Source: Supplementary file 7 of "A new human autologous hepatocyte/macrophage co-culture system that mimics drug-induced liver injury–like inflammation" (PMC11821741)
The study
The authors culture primary human hepatocytes from liver resections together with macrophages, at four hepatocytes to one macrophage, for work on drug-induced liver injury. The macrophages are either hepatic macrophages from the same liver sample (co-culture CoC1) or M0 macrophages made from the THP1 cell line with PMA (CoC2).

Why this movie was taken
It appears to belong to the timelapse movies describing the shape and behaviour of cells in the co-cultures, probably without drug. The caption gives no content and the text does not cite this file, so the co-culture type, donor, and culture age are unsure. It is a single-panel, greyscale transmitted-light view with no fluorescent marker; individual cells are not labelled by type. A magenta line is drawn on the last frame; its meaning is not stated, but it is probably a tracking overlay. There are 120 frames of 638 by 480 pixels. Frame interval, total duration and scale are not given.

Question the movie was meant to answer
How do the different cells in the co-culture look and behave over time, and does their position or shape change?

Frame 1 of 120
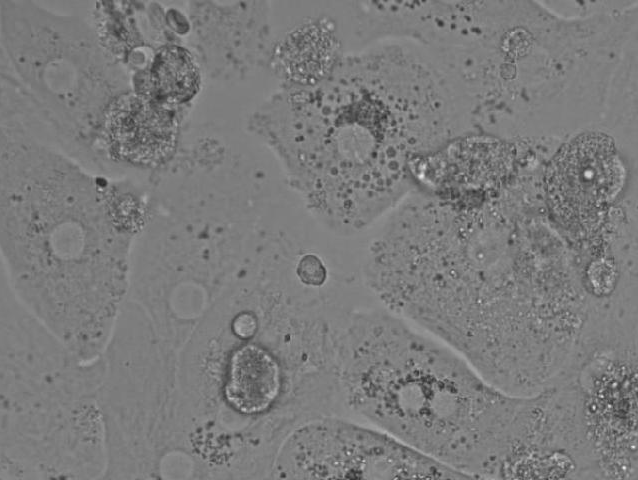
The hepatocytes form a broad, flattened, incomplete layer, in which metabolic cells share a dish with macrophages, roughly four to one. In liver, hepatocytes metabolise drugs and store lipid, while resident macrophages sit nearby, clear debris and release cytokines that can change how hepatocytes tolerate a toxic drug. The movie asks how these cells look and whether they move or change shape, probably without drug.

Spread hepatocytes are recognisable by smooth, pale round nuclei ringed by granules and droplets; one appears to have two nuclei, common in human hepatocytes. The droplets crowding around one nucleus are probably lipid, with lysosomes or lipofuscin possibly among the darker granules. Thin, organelle-poor margins separate the cells, so they are well attached, though more spread than the compact cuboidal form of fresh hepatocytes.

Rounded granular bodies lie on or between them, probably poorly attached or dying hepatocytes, although some could be debris-laden macrophages. A small compact cell, no larger than a hepatocyte nucleus, sits alone on the thin central region. It could be a small macrophage, a lymphocyte or a red cell carried over from the resection; without a marker, its behaviour will be the best clue. One frame cannot yet show motility.

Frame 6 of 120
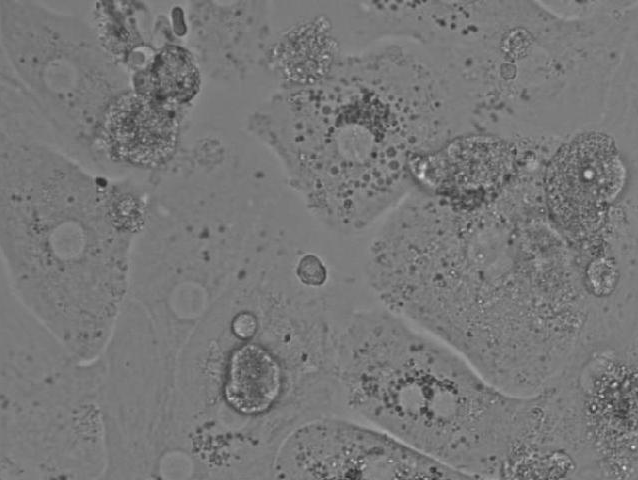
The culture holds its architecture over these frames: hepatocyte borders and nuclei stay in place, as expected of well-spread cells anchored to the substrate and to each other. Inside them, small granules and droplets shift slightly around the nuclei, including between the two nuclei of the binucleate cell. This is probably a mix of motor-driven transport along microtubules and random jostling, and suggests these cells are alive.

The clearest change is in a small, dark, smooth cell beside the rounded cluster. It turns from a tilted oval with a paler centre to a narrow, waisted profile, as a biconcave disc would when tipped on edge. It is therefore probably a red cell left from the resection, rocking passively rather than crawling. The granular body above the droplet-rich hepatocyte also alters its outline slightly, perhaps ruffling, which keeps a macrophage possible.

The isolated central cell has not moved; its similar size keeps red cell among the options.

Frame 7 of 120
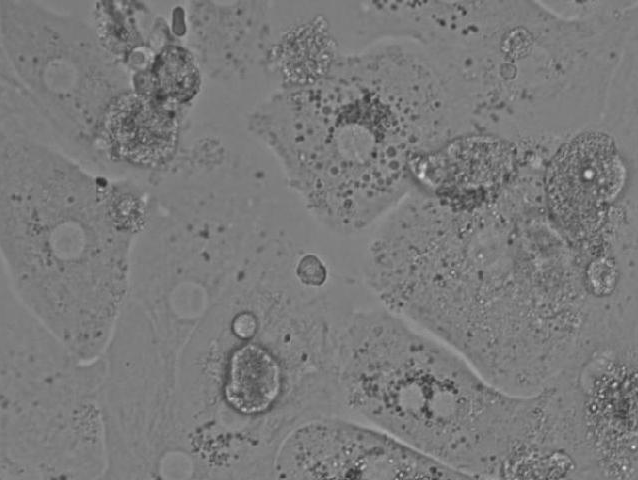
Almost nothing changes in the culture over this single interval: hepatocyte borders, nuclei and larger droplets hold their positions, so the layer stays firmly anchored. Within the broad hepatocyte beneath the two large granular bodies, some of the finest granules rearrange, notably just below the dark droplet cluster, while several larger granules near the nucleus stay in place. Small organelles are probably being jostled or carried in short runs through the cytoplasm, while larger ones are held back by the cytoskeleton. One step cannot separate random from motor-driven movement.

The two granular bodies keep their outlines, and the bright inclusion in the rounder one stays put. Neither extends a protrusion or crawls, which gives no support for an actively migrating macrophage, though a resting one or a rounded hepatocyte would look the same. The probable red cell shifts from a waisted to a more club-shaped profile without leaving its place, consistent with continued passive rocking.

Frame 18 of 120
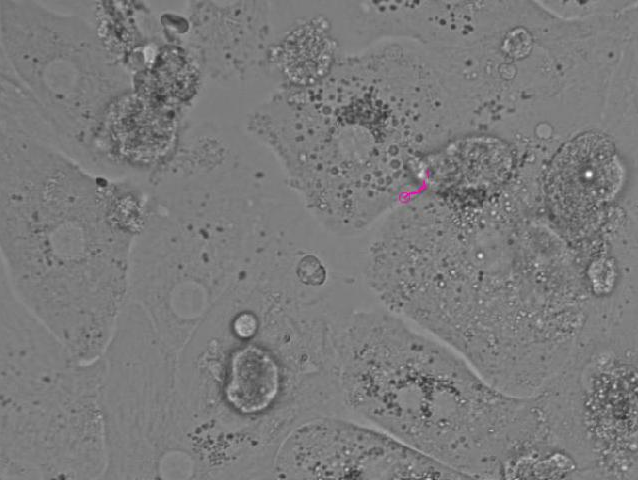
A pale cell works its way into the cluster of rounded bodies, the clearest cell movement of this interval. It shows first as a faint oval beside the probable red cell, brightens, then moves down the side of the rounded granular body. By the end it is squeezed thin between that body and a small ring-like neighbour. Narrowing to enter a gap suggests an actively deforming cell, perhaps a macrophage or another leukocyte, though sinking passively between rounded cells is not excluded.

At the two large granular bodies, a pale sphere that sat between them slips out mainly around frames 10 to 16, then slows as its outline becomes rounder. It could be a membrane bleb, a shed vesicle or a loose small cell. A drawn track starts at frame 12 from the tapered end of one body and follows the hepatocyte border. The body does not travel with it, so whatever is followed comes out from beside or beneath the body; it is still too faint to identify.

The probable red cell pivots to a broader, dished face. The isolated central cell stays put but now shows internal structure, making a red cell less likely there, although hepatocyte granules brighten at the same time, so focus has shifted. Hepatocyte borders hold.

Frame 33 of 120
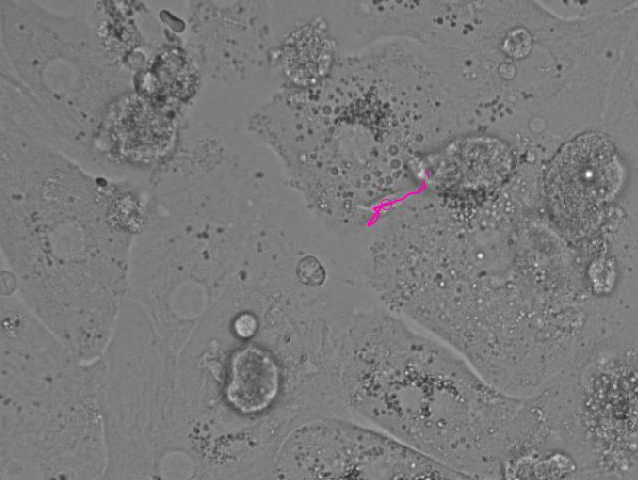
A thin, motile cell now travels along the edge of the droplet-rich hepatocyte. The tracked point advances along the hepatocyte border toward the open thin region, slows near the corner, then doubles back. A pale, slender process appears ahead of it midway, and by the end it points along the hepatocyte's lower edge instead. Extending a process, pausing and redirecting it fits actin-driven probing, probably by a flattened macrophage, though another non-parenchymal cell is possible; the overlay hides much of its body. The large granular body near the start of the track stays behind, so it is not the traveller.

Two newcomers enter at the opposite edge of the field. A pale disc, about the size of a red cell, slides in beside a hepatocyte border around frame 22 and stays there. Near frame 32 a compact cluster of refractile granules follows from outside the field, probably a second crawling cell carrying ingested or lysosomal material.

In the rounded cluster, the pale squeezed cell passes on into the next gap and lodges there by about frame 28. The hepatocytes and the isolated central cell stay put, so these movements are not whole-field drift. The probable red cell tips to a narrow, waisted profile, again consistent with passive rocking of a disc.

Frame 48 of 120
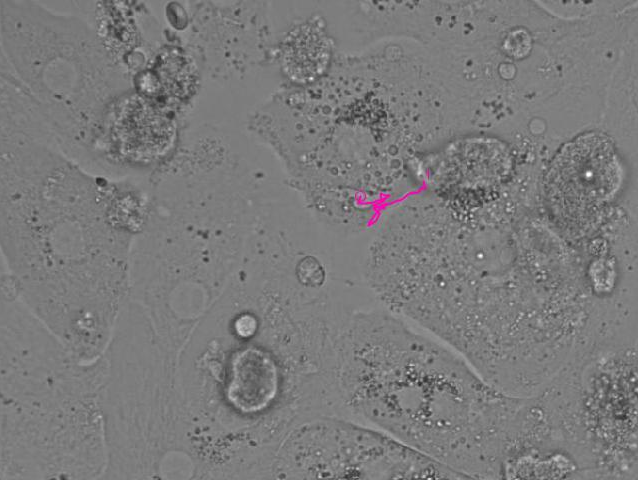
The slender migrating cell shows little net progress for most of this interval, then sets off again in a new direction. It loiters at the lower corner of the droplet-rich hepatocyte, its track folding into a tight knot, while its body shortens from a thin profile into a compact, pale rounded form. Late on it re-spreads and moves along or over the hepatocyte margin, away from the large granular body. Such retraction, rounding and repolarising suggests actin-driven exploration rather than a steady chemotactic run, and fits a macrophage surveying hepatocytes, though identity remains unproven.

The second, untracked traveller that has just entered now crosses a hepatocyte border and moves inward over that cell, covering about three red-cell widths. It pauses near the border, then nearly doubles its pace. Its granules stay together while the hepatocyte's own granules stay put, so neither drift nor organelle transport explains it; it is probably a thin macrophage carrying ingested granules, whose own outline is nearly invisible.

The probable red cell pivots from its waisted edge to an oval, dished face, strengthening the biconcave-disc reading. The hepatocytes stay anchored.

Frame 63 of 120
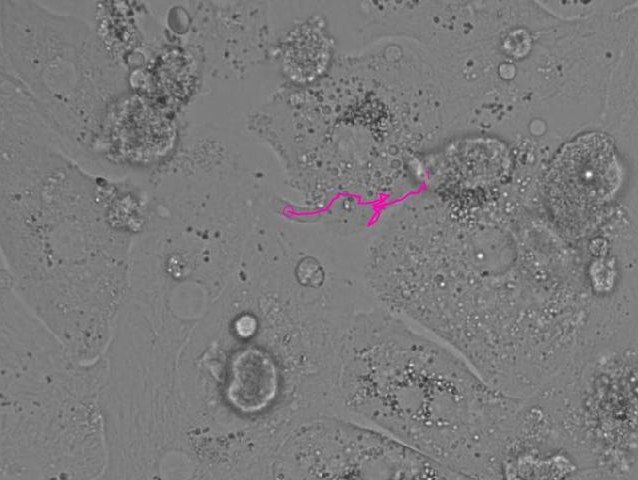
The migrating cell now leaves the droplet-rich hepatocyte and crawls into the open, thin region, changing from local probing to a more persistent run. It first creeps slowly along the hepatocyte margin as a pale, compact body, then pushes a thin, pointed process past the edge, and its advance roughly doubles in speed as it elongates into a spindle. This order fits actin-driven protrusion followed by the body being drawn forward, probably in a macrophage, though no marker confirms that.

The second traveller moves farther and more steadily. Its compact granular cluster crosses a hepatocyte border and skirts a round nucleus, at first roughly in line with the isolated central cell, then bending away toward a group of dark granules, while the border and nucleus stay put. That supports a cell crawling over the layer rather than organelle transport within one hepatocyte; the granules are probably its own ingested or lysosomal cargo. The central cell does not move or visibly respond.

The pale cell lodged in the rounded cluster does not leave its gap but changes outline around frames 50 to 60, so it is probably alive and remodelling its surface. The probable red cell keeps rocking in place.

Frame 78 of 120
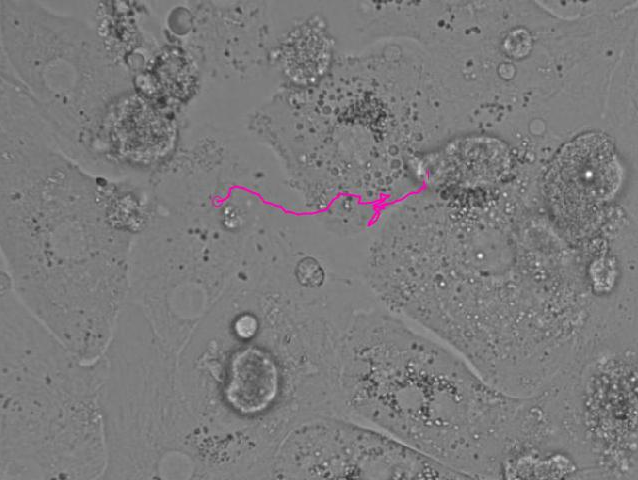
The two crawling cells now converge over the open, thin region, the first sign in this movie that they may interact. The tracked cell leaves the hepatocyte edge as a spindle, advances fairly steadily, then broadens behind a faint, curved front and bends its path toward the hepatocyte nucleus that the other cell has just passed. The granular traveller meanwhile moves away from that nucleus and ends next to the tracked cell, their centres less than one red-cell width apart. It passes the isolated central cell at a distance of several cell widths, with no response on either side. The meeting could reflect chemical signals between macrophages or simply chance crossing of two exploratory paths.

The granular traveller slows and spreads out, then gathers again while crossing a group of dark granules, which it leaves in place. It therefore probably crawls over granules held in or on the hepatocyte below, without visibly engulfing them. The probable red cell tips onto a rounder face, while the hepatocytes and central cell stay anchored.

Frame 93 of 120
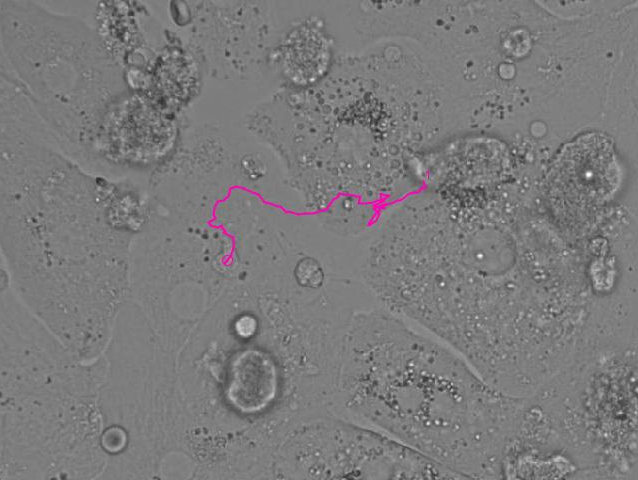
The two crawling cells pass close to each other and separate, so their meeting looks like a brief crossing rather than a lasting contact or aggregation. They stay within about one red-cell width for only the first few frames, then part steadily. The granular traveller swings behind the tracked cell, spreads, crosses the tracked cell's earlier path and continues toward the droplet-rich hepatocyte's margin, becoming compact again. It carries its refractile granules with it, as expected of cargo inside a motile cell.

The tracked cell slows beside the group of dark granules, turns and opens a faint fan, probably an actin-rich lamellipodium. It then elongates and runs more quickly toward the nearby hepatocyte nucleus, ending with a rounded front. The dark granules stay put, so it does not visibly engulf them. Alternating pauses, turns and runs fits macrophage-like surveillance, though signals between the cells remain possible.

A small cell drops onto the layer at frame 82, first as a narrow, two-lobed profile, then within a frame or two as a round disc with a contrasting dimple, and barely moves afterwards. Tipping from edge to face like this fits a biconcave red cell settling from the medium. The hepatocytes stay anchored.

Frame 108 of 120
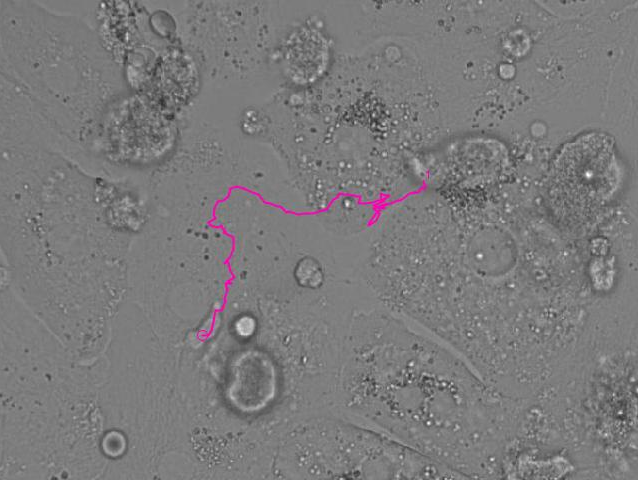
The tracked cell changes from a broad, searching shape into a polarised runner. It advances slowly at first with a faint, spread front, then narrows into a spindle and speeds up, skirting the hepatocyte nucleus and the bright sphere beside it. A slim rear trails behind, as expected when actin pushes the front and myosin contraction draws in the back. It ends close to the large, bright-rimmed rounded body, probably a dying or poorly attached hepatocyte. Dying cells can release attractants for macrophages, but a chance approach fits as well, and no engulfment is visible.

The granular traveller goes the opposite way, along the droplet-rich hepatocyte's margin, slowing midway and repeatedly rearranging its refractile granules. The widening gap strengthens the view that their meeting was brief.

The pale cell lodged in the rounded cluster broadens around frames 93 to 97, its thin rim extending over the small ring-like neighbour, so it is probably still active. The probable red cell flips from a narrow, dished oval to a full face while drifting off the cluster, then swings back on edge and ends as an oval touching it, so it is loose rather than strictly fixed. Hepatocyte borders and the isolated central cell stay put; brighter droplets probably reflect focus.

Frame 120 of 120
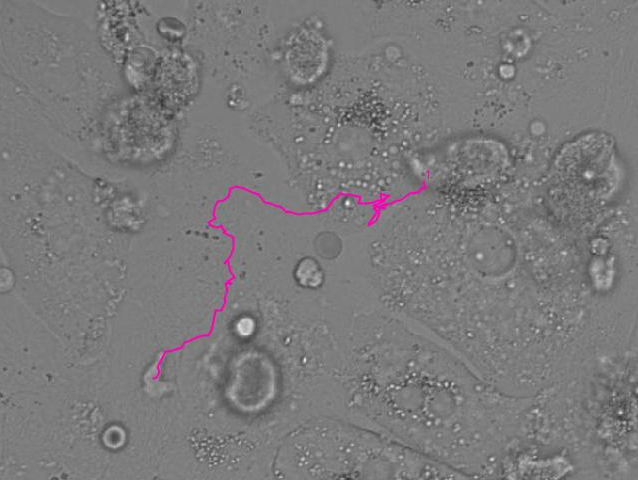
The tracked cell moves past the large rounded body and away from it, which weakens my suggestion that a dying cell was attracting it. It first stretches into a spindle with a pointed front and a slim tail. It then opens a faint fan, splits its front into short branches, and turns to run beside the rounded body at a distance. It slows as it ends with a broad, thin front, probably an actin-rich lamellipodium. This cycle of extending, choosing a direction and retracting the rear again fits macrophage-like surveillance without engulfment.

The granular traveller reaches the tip of the droplet-rich hepatocyte's margin, moves off it into the thin region beyond, and slows to a near halt as a smaller, compact cluster.

A dimpled disc arrives beside the isolated central cell and settles flat within a few frames, then barely moves. It is probably a red cell sinking from the medium, unlike the crawlers. The central cell brightens along with the bright sphere and many droplets, so this is mainly a focus change.

Overall, hepatocytes stay anchored, with slight shifts of their contents, while two thin, probable macrophages roam over them.

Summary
Well-spread human hepatocytes form an anchored layer, and small motile cells, probably macrophages, crawl over it. The hepatocytes keep their borders and nuclei from frame 1 to 120, while their granules and droplets shift slightly. Droplet brightening late in the movie is probably mostly focus change.

The tracked cell comes out from beside or beneath a large granular body from about frame 12, then probes the droplet-rich hepatocyte's edge, doubling back and rounding up until about frame 45. It runs into the open, thin region by frame 63, turns near frames 78–93, and passes a large rounded body before frame 120. Its spindle, fan and tail shapes fit actin-driven protrusion with rear retraction.

A second, granule-rich crawler enters the field near frame 32, crosses the layer, passes within about one red-cell width of the first near frames 78–81, moves away and almost stops after frame 112. A third, pale cell squeezes into the cluster of rounded bodies by about frame 28 and stays there. Probable red cells rock or settle passively. No frame interval or scale is given, but if the flat discs are red cells about 7.5 µm wide, the tracked path is roughly 140 µm long and the granular cell's roughly 110 µm.

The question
This movie answers the question partly. It clearly separates behaviours: hepatocytes hold their position and spread shape (compare frames 1 and 120), while two small, thin cells change both. The tracked cell alternates between local probing (frames 12–45) and longer runs (frames 55–119), reshaping repeatedly. The granular cell also travels far, from frames 32 to 112. Rounded granular bodies mostly stay put.

Cell identity is not settled. Macrophage is likely for the crawlers, but other leukocytes are possible, and the co-culture type is unknown. In rat liver cultures, small telocyte-like cells also crawl along borders and beneath cells; they averaged 6–12 µm per minute against about 1 µm per minute for Kupffer cells/macrophages (PMC13511627), so the frame interval would help decide. Without a hepatocyte-only control, the movie cannot show whether either cell type alters the other's behaviour.

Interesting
First, the two crawlers differ: one is pale and nearly granule-free, the other carries refractile granules throughout. They could be different cell types, or macrophages with different feeding histories. I am confident of the difference, not its cause. Live CD68-reporter or CD14/CD3 labelling with a lysosomal dye would test this.

Second, the tracked cell passes the large rounded body by frame 120 without visible engulfment. The body may be alive, lack "eat-me" signals, or simply be too large. My confidence is moderate, since engulfment of small fragments could be missed. Annexin V, a viability dye and pH-sensitive labelling of hepatocyte debris would help.

Third, the pale cell that wedges into the rounded cluster (frames 7–28) narrows to pass between two bodies, reshapes near frames 50–60 and broadens near 93–97. It could be a macrophage settling against dying hepatocytes, which would be a more lasting contact than either crawler makes. My confidence is moderate that it is an active cell and low that it is a macrophage. A macrophage reporter with a viability dye and focus stacks would test this. By contrast, the isolated central cell's brightening follows the focus change and is not good evidence of blebbing or death.

